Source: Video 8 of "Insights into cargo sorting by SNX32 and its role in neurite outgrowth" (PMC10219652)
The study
The authors examine the sorting nexin SNX32, a member of the SNX-BAR family, in intracellular membrane protein trafficking and in neuronal cell lines, and compare it with its close homologue SNX6. One protein they follow is Basigin (BSG), a transmembrane protein of the immunoglobulin superfamily.

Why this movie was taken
It compares pHluorin-tagged BSG near the cell surface after different knockdowns. Mouse neuroblastoma Neuro2a cells stably carry a doxycycline-inducible pHluorin-BSG (green; pHluorin is a pH-sensitive GFP), induced about 13 h before imaging. Three panels, labelled in the frames: left, Scrambled (control siRNA); middle, siSNX6; right, siSNX32; siRNA treatment lasted up to 72 h. Live TIRF microscopy, which selectively excites fluorescence close to the coverslip, 60x objective, 37°C. The caption gives one frame every 3.3 s for 1 min; the printed clock runs from 00:00 to 00:19, with no unit, and does not match that duration. Scale bar 10 µm.

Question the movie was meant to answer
How do the number, brightness and behaviour of pHluorin-BSG spots near the cell surface compare between the three siRNA conditions?

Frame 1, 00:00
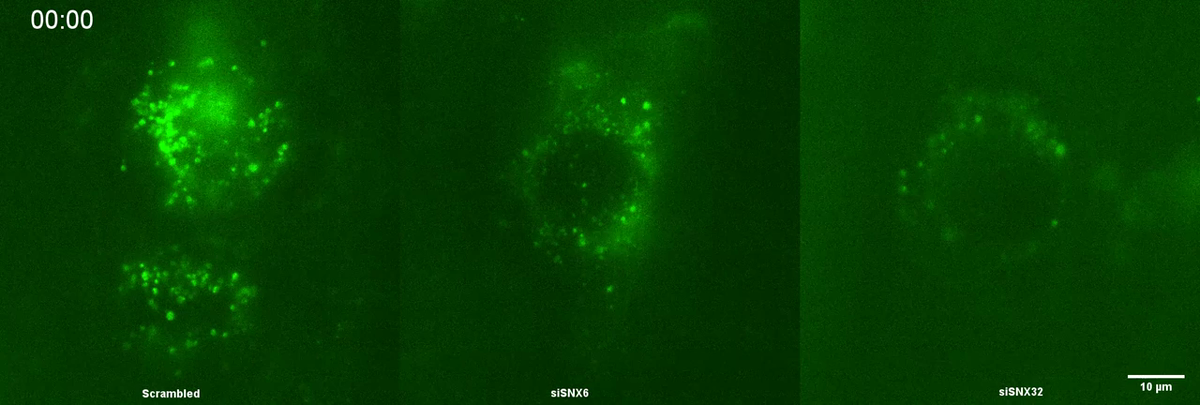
Basigin, a single-pass membrane glycoprotein, reaches the surface of these Neuro2a cells by secretion, and in other cells it is also internalised and recycled through endosomes. SNX-BAR proteins bind and curve endosomal membrane, helping draw cargo into tubules and carriers. The experiment asks whether losing SNX32, or its homologue SNX6, reduces the basigin that gets to the cell periphery. pHluorin, if it faces the lumen and outside as intended, is dimmed in acidic compartments and brightens at neutral pH, so a bright spot could be a mildly acidic or neutral carrier near the membrane, or basigin newly exposed at the surface.

At this moment the two control cells hold many bright pHluorin-BSG spots, crowded along one side of the upper cell, where some merge into clumps or short elongated structures; its diffuse glow is probably out-of-focus or surface basigin. The SNX6-depleted cell keeps numerous but smaller, mostly dimmer spots around a dark centre, probably the nucleus. The SNX32-depleted cell has only a few faint spots in a similar ring. This fits impaired basigin delivery without SNX32, but lower expression, faster degradation, more acidic carriers or poorer contact with the coverslip could look the same. One frame of one or two cells cannot show movement or fusion.

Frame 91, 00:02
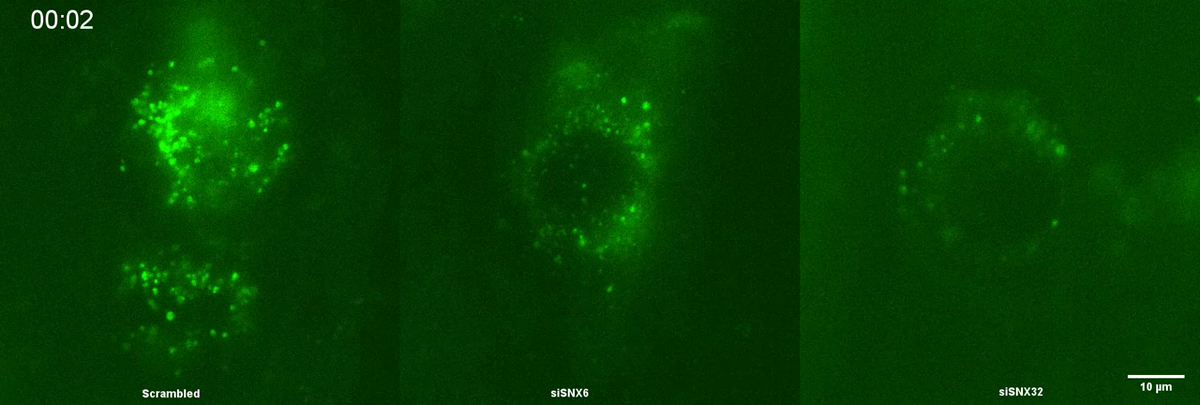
Most pHluorin-BSG compartments stay where they were, but the upper control cell's detectable pool is already changing. At one end of the curved row along its edge, opposite the crowded side, a barely visible spot brightens severalfold and stays compact. At the cell's far tip, a basigin structure about 2.5 µm long begins to dim. The spot is probably a compartment approaching the glass, where TIRF excitation is stronger, although loss of luminal acid could look the same. A fusing acidic carrier would be expected to brighten almost at once; some receptors then spread, while others stay clustered at the site (PMC4217495). This rise takes several images and shows no spreading, so it is not clear exocytosis.

The SNX6-depleted cell keeps its many small spots and the SNX32-depleted cell its sparse, faint ring, so the difference between conditions is not a momentary fluctuation. The clock advances about once per three new images; if it reads seconds, images are about 0.3 s apart, so 3.3 was probably a rate per second.

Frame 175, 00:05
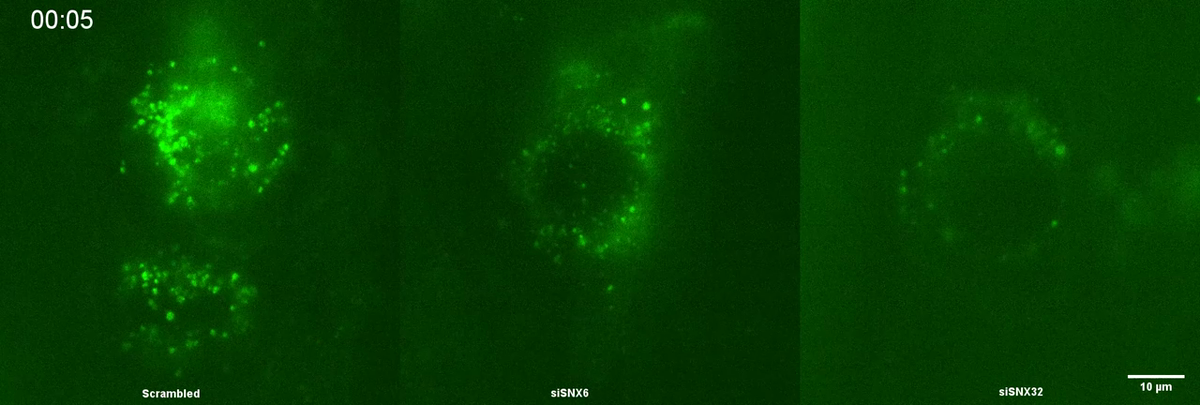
Most basigin compartments remain confined in all three conditions, while a minority enter or leave the detectable layer. In the upper control cell, the newly visible spot at the end of the edge row keeps brightening and is now one of the clearest there. The elongated structure at the far tip loses most of its length and leaves a compact spot at one end, as expected if a tubular endosome retracted or tilted out of the illuminated layer. None of these changes flares and spreads. A carrier running steadily along a microtubule at about a micrometre per second would cover more than 2 µm in this interval if the clock reads seconds, and no clear control spot does.

In the SNX6-depleted cell, the brightest spot inside the dark centre fades by roughly a quarter, more than the general bleaching, so this compartment is also changing height, pH or content. The SNX32-depleted cell's ring stays sparse. It spans nearly 30 µm, wider than I would expect for a nucleus, so it may follow the cell margin, with the centre poorly apposed to the glass. Poor contact therefore remains a real alternative to reduced basigin delivery.

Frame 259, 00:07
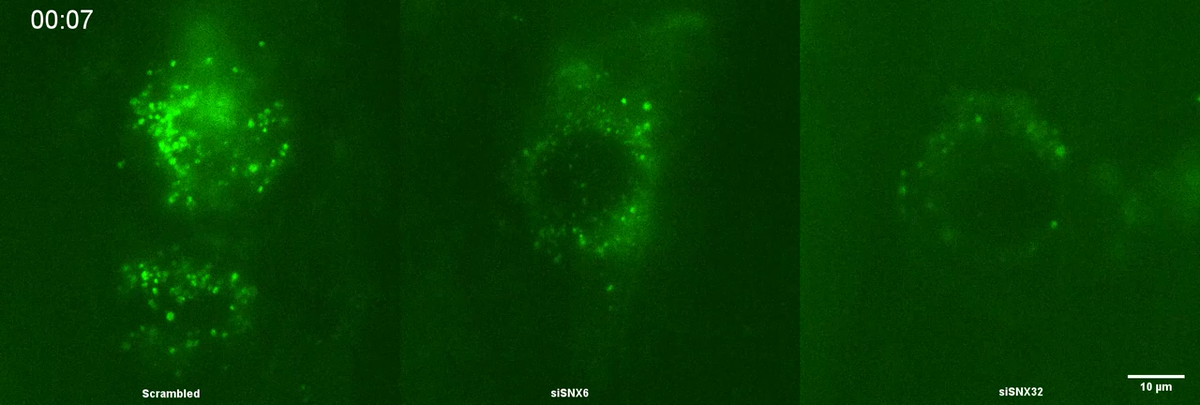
The isolated pair just outside the upper control cell's crowded side swings through roughly 50° and shifts about 1 µm, while the neighbouring clumps hold still. Its brighter spot dims by about a third as it moves. The two spots stay about 1 µm apart, so they are probably linked endosomes, or clusters on a thin protrusion, turning together and tilting away from the glass. In the edge row, another spot brightens steadily without spreading. The control pool is therefore mostly confined, but part of it moves in and out of the illuminated layer.

In the SNX6-depleted cell, a small spot is clear beside a cluster at the lower margin, where little was visible at the start. The faint spots inside its dark centre show that some of that region lies close enough to the glass to be detected, and the nucleus may simply leave little room for compartments there. In the SNX32-depleted cell, one small spot becomes distinct beside the brightest cluster while a neighbour fades to about half its starting level. Its centre stays empty and the ring does not refill, so less basigin and poorer contact both remain possible.

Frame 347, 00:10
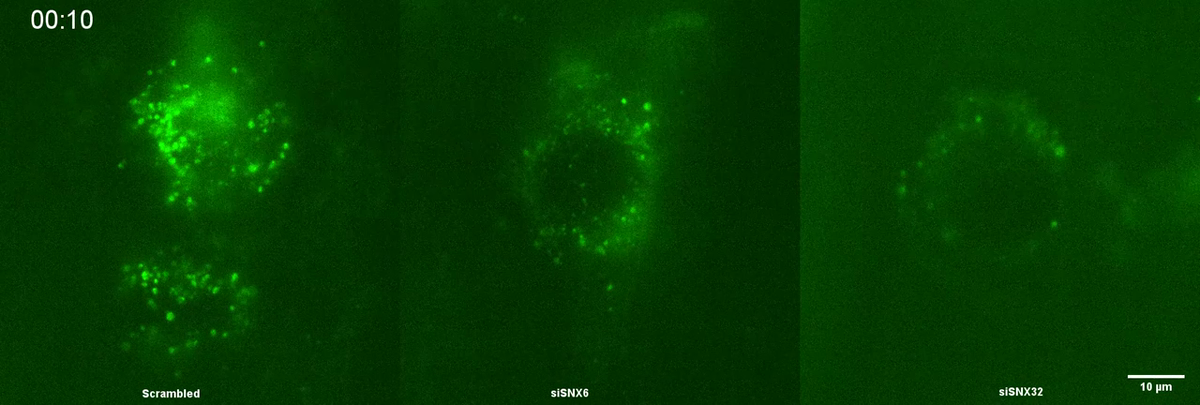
The isolated pair outside the upper control cell reaches the far point of its swing and begins to turn back, so it behaves like a compartment on an elastic or loosely held tether rather than a carrier on a run. At the cell's tip, the compact remnant of the earlier elongated structure becomes round and brighter than before. This fits basigin membrane gathering into one body or moving closer to the glass. A spot at the outer end of the scattered group opposite the crowded side has faded to about a third of its starting level, far more than bleaching explains. The packed clumps keep their arrangement, and no spot flares and spreads as a fusing acidic carrier might.

The brightest spot inside the SNX6-depleted cell's dark centre settles at about half its starting level. The general cell signal falls by only about a tenth over the whole movie, so that loss is local, though its cause is unknown. The SNX32-depleted cell keeps its sparse ring and its one newly distinct small spot. Its difference from control lies in the standing pool of detectable basigin; a difference in delivery or fusion rate has not been shown.

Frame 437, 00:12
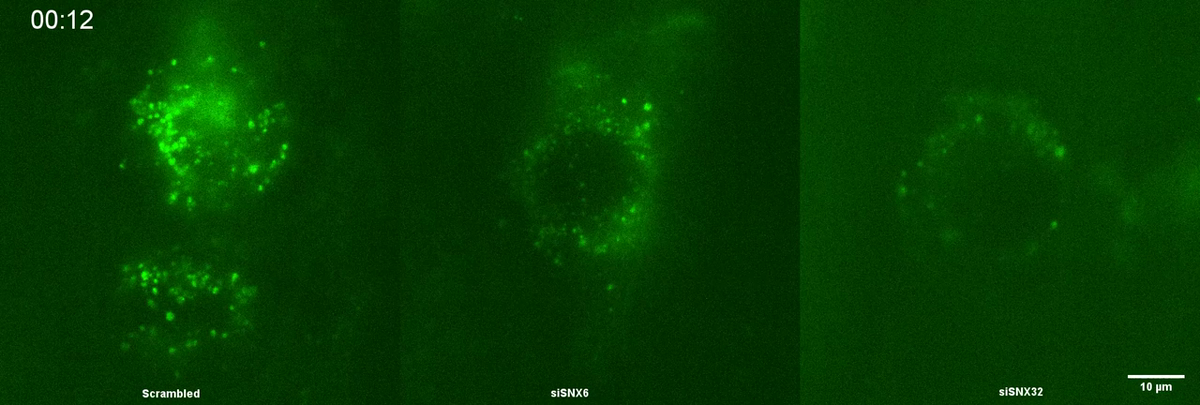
The isolated pair outside the upper control cell swings most of the way back and regains brightness. Recovery rules out bleaching as the cause of its earlier dimming and makes a reversible tilt or height change more likely. At the tapered tail of the same cell, two neighbouring spots draw together into one brighter spot. They may be touching or fusing endosomes, but blur could merge two separate ones. Most other compartments, including the curved edge row, only jiggle, as expected when they are held by tethers or crowded cytoplasm. No spot flares and spreads into the membrane.

Many control spots are close to 1 µm across, and spots in the depleted cells are only slightly smaller, about 0.9 µm. The recording blurs even a point to about half a micrometre, so size cannot tell endosomes from clustered carriers or surface patches. Basigin compartments therefore differ between conditions more in how many are detectable and how bright they are than in width. The SNX6-depleted cell keeps its intermediate pattern and the SNX32-depleted cell its sparse ring.

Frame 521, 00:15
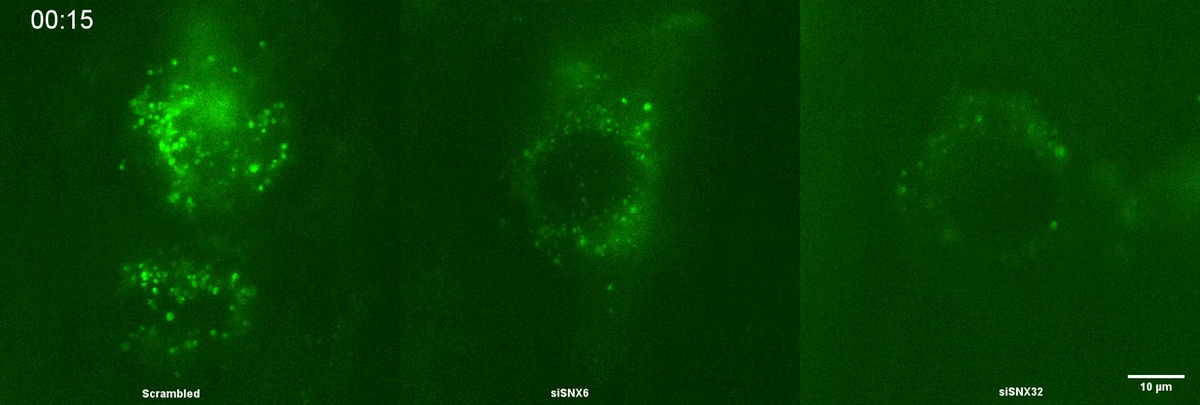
Most basigin compartments stay confined in all three conditions, with a few slow local changes. In the upper control cell, the isolated pair is close to its original place and brightness, and the merged spot on the tail separates into two again, so touching or overlapping is more likely than fusion there. A faint, tapering patch at the crowded margin keeps its shape, but a spot on its border has dimmed to less than half. The patch is probably a thin piece of cell edge carrying surface basigin, though unresolved endosomes could look similar. Isolated pinpoints that flash in a single image outside the depleted cells are probably camera noise, not exocytosis.

Internal endosomes and stable surface clusters would both shine with pHluorin. Briefly acidifying the medium would quench the surface pool and leave the internal one largely visible.

In the SNX6-depleted cell, a small spot at the border of the dark centre roughly doubles in brightness over several images and stays, so compartments still enter the detectable layer without SNX6. The SNX32-depleted cell keeps its sparse ring. The slightly higher background around it suggests illumination or display may differ, so its spot scarcity is safer evidence than its dimness, although faint spots could still be hidden.

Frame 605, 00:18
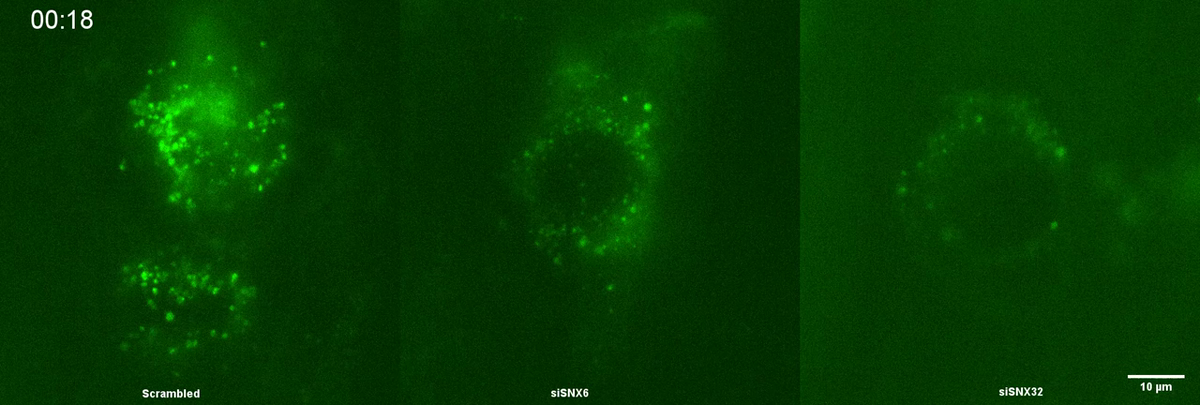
An elongated basigin structure at the outer end of the scattered group in the upper control cell brightens strongly at one end within about 2 s by the clock, then loses about a third of that gain as its signal evens out into a bar about 1.5 µm long. This is the nearest thing to a delivery event so far. The rise nevertheless takes several images, and no halo forms in the surrounding membrane, so a tubule tilting toward the glass, or basigin moving along it, is more likely than fusion. Other control clumps and most of the edge row only wobble.

If the clock reads seconds, compartments have been followed for about 18 s, long enough for a steady microtubule run of many micrometres, and none is clear. In other cells, internalised basigin enters recycling tubules (PMC3839925), so a largely confined pool over this short window does not mean that trafficking has stopped.

Across the movie so far, control cells hold the most bright spots, the SNX6-depleted cell many mostly dimmer ones, and the SNX32-depleted cell few and faint ones. This agrees with a stronger need for SNX32 in maintaining basigin near the surface, but with one or two cells per condition, expression, degradation, acidification and coverslip contact remain unresolved.

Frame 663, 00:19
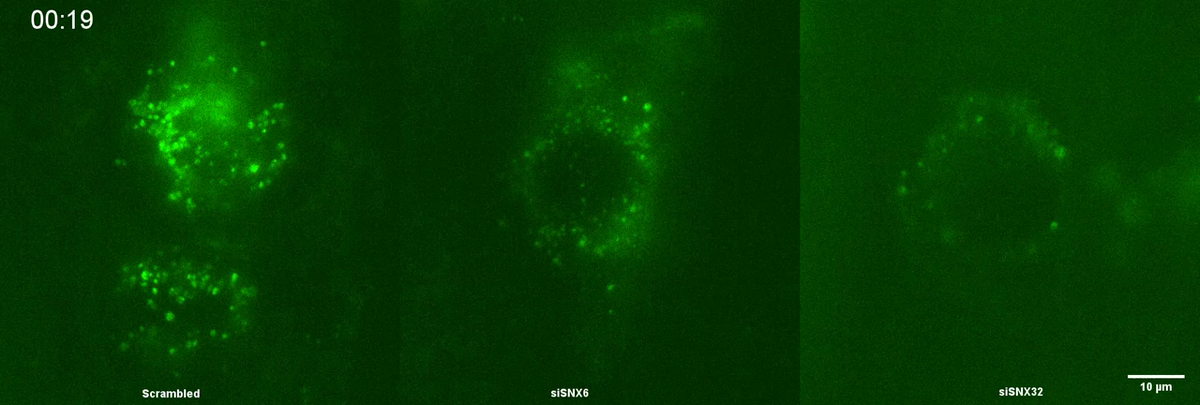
The isolated pair just outside the upper control cell's crowded side swings again. Its two spots turn from slanted to side by side within about 2 s by the clock, and the brighter one shifts by about 1.1 µm and dims, while the neighbouring clumps hold still. It followed almost the same path earlier in the movie and then recovered its place and brightness, so this is repeated rocking, not a one-way departure or fusion. The pair is probably two linked endosomes, or surface clusters on a thin, poorly visible protrusion, on a loose tether; the dimming fits tilting out of the illuminated layer. A short motor-driven pull is possible, but there is no sustained run.

The SNX6-depleted and SNX32-depleted cells show no comparable swing, although a bright spot at the SNX6-depleted cell's upper margin shifts by about half a micrometre, and one moving pair cannot establish a mobility difference. The lasting contrast is in the standing pool of detectable basigin, most reduced in the SNX32-depleted cell; trafficking rates remain unmeasured.

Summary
Basigin travels to the cell surface by secretion and, in other cells, recycles through endosomes (PMC6561952), from which SNX-BAR proteins help form carriers. pHluorin-BSG reports molecules in neutral or mildly acidic surroundings near the coverslip, so its spots could be endosomes, carriers or surface clusters. At 00:00 the two control cells hold many bright spots, the SNX6-depleted cell many mostly dimmer ones, and the SNX32-depleted cell a sparse, faint ring, and this ranking lasts to 00:19. The movie holds 66 distinct images; if its clock reads seconds, they are about 0.3 s apart and the whole record lasts about 20 s. Most compartments stay confined, without sustained runs or abrupt fusion flashes. A minority do change: in the upper control cell one edge spot appears and persists, an elongated structure shortens to a round spot, a group's outer end fades and later brightens as a bar, and an isolated pair swings out, returns and swings again. Smaller gains and losses occur in both depleted cells. Gradual, sometimes reversible changes fit movement toward or away from the glass better than bleaching, which removes only about a tenth of the signal.

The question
The movie answers partly. At one detection threshold, the control cells start with about 80 and 40 spots, the SNX6-depleted cell about 65, and the SNX32-depleted cell about 15. SNX6 depletion therefore goes with dimmer spots more than fewer, whereas the SNX32-depleted cell has both fewer and fainter ones. Behaviour looks similar: typical spots wander less than half a micrometre, and about a fifth to a quarter change brightness more than twofold in each condition, although 15 spots are too few for a firm comparison. The result agrees with SNX32 supporting basigin near the surface, but with one or two cells per condition, expression, degradation, pH, coverslip contact and display differences remain possible. The study's companion movie with SNX32 shRNAs does not show fewer spots than its control field, so single fields are weak evidence. Quantifying many cells, measuring total BSG, and rescuing with siRNA-resistant SNX32 would test this.

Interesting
First, basigin compartments surround a dark centre in both depleted cells, and the lower control cell also has a spot-poor region. The ring is therefore probably cell geometry, such as nuclear exclusion or poor contact, rather than a knockdown effect. I am moderately sure; a nuclear dye and a membrane marker in TIRF would test it.

Second, elongated basigin structures in the upper control cell shorten to a round spot or brighten at one end and then even out. They could be recycling tubules retracting or tilting. The shape changes are clear, their identity uncertain; a tubule marker, plus brief medium acidification to quench surface pHluorin, could separate these.

Third, the isolated pair beside the upper control cell swings twice along a similar path while the crowded pool holds still, dimming each time and recovering in between. Rocking on a loose attachment, perhaps on a thin protrusion, fits this. I am moderately sure of the rocking and unsure of the attachment; imaging with a membrane marker, with and without actin or microtubule disruption, would test it.

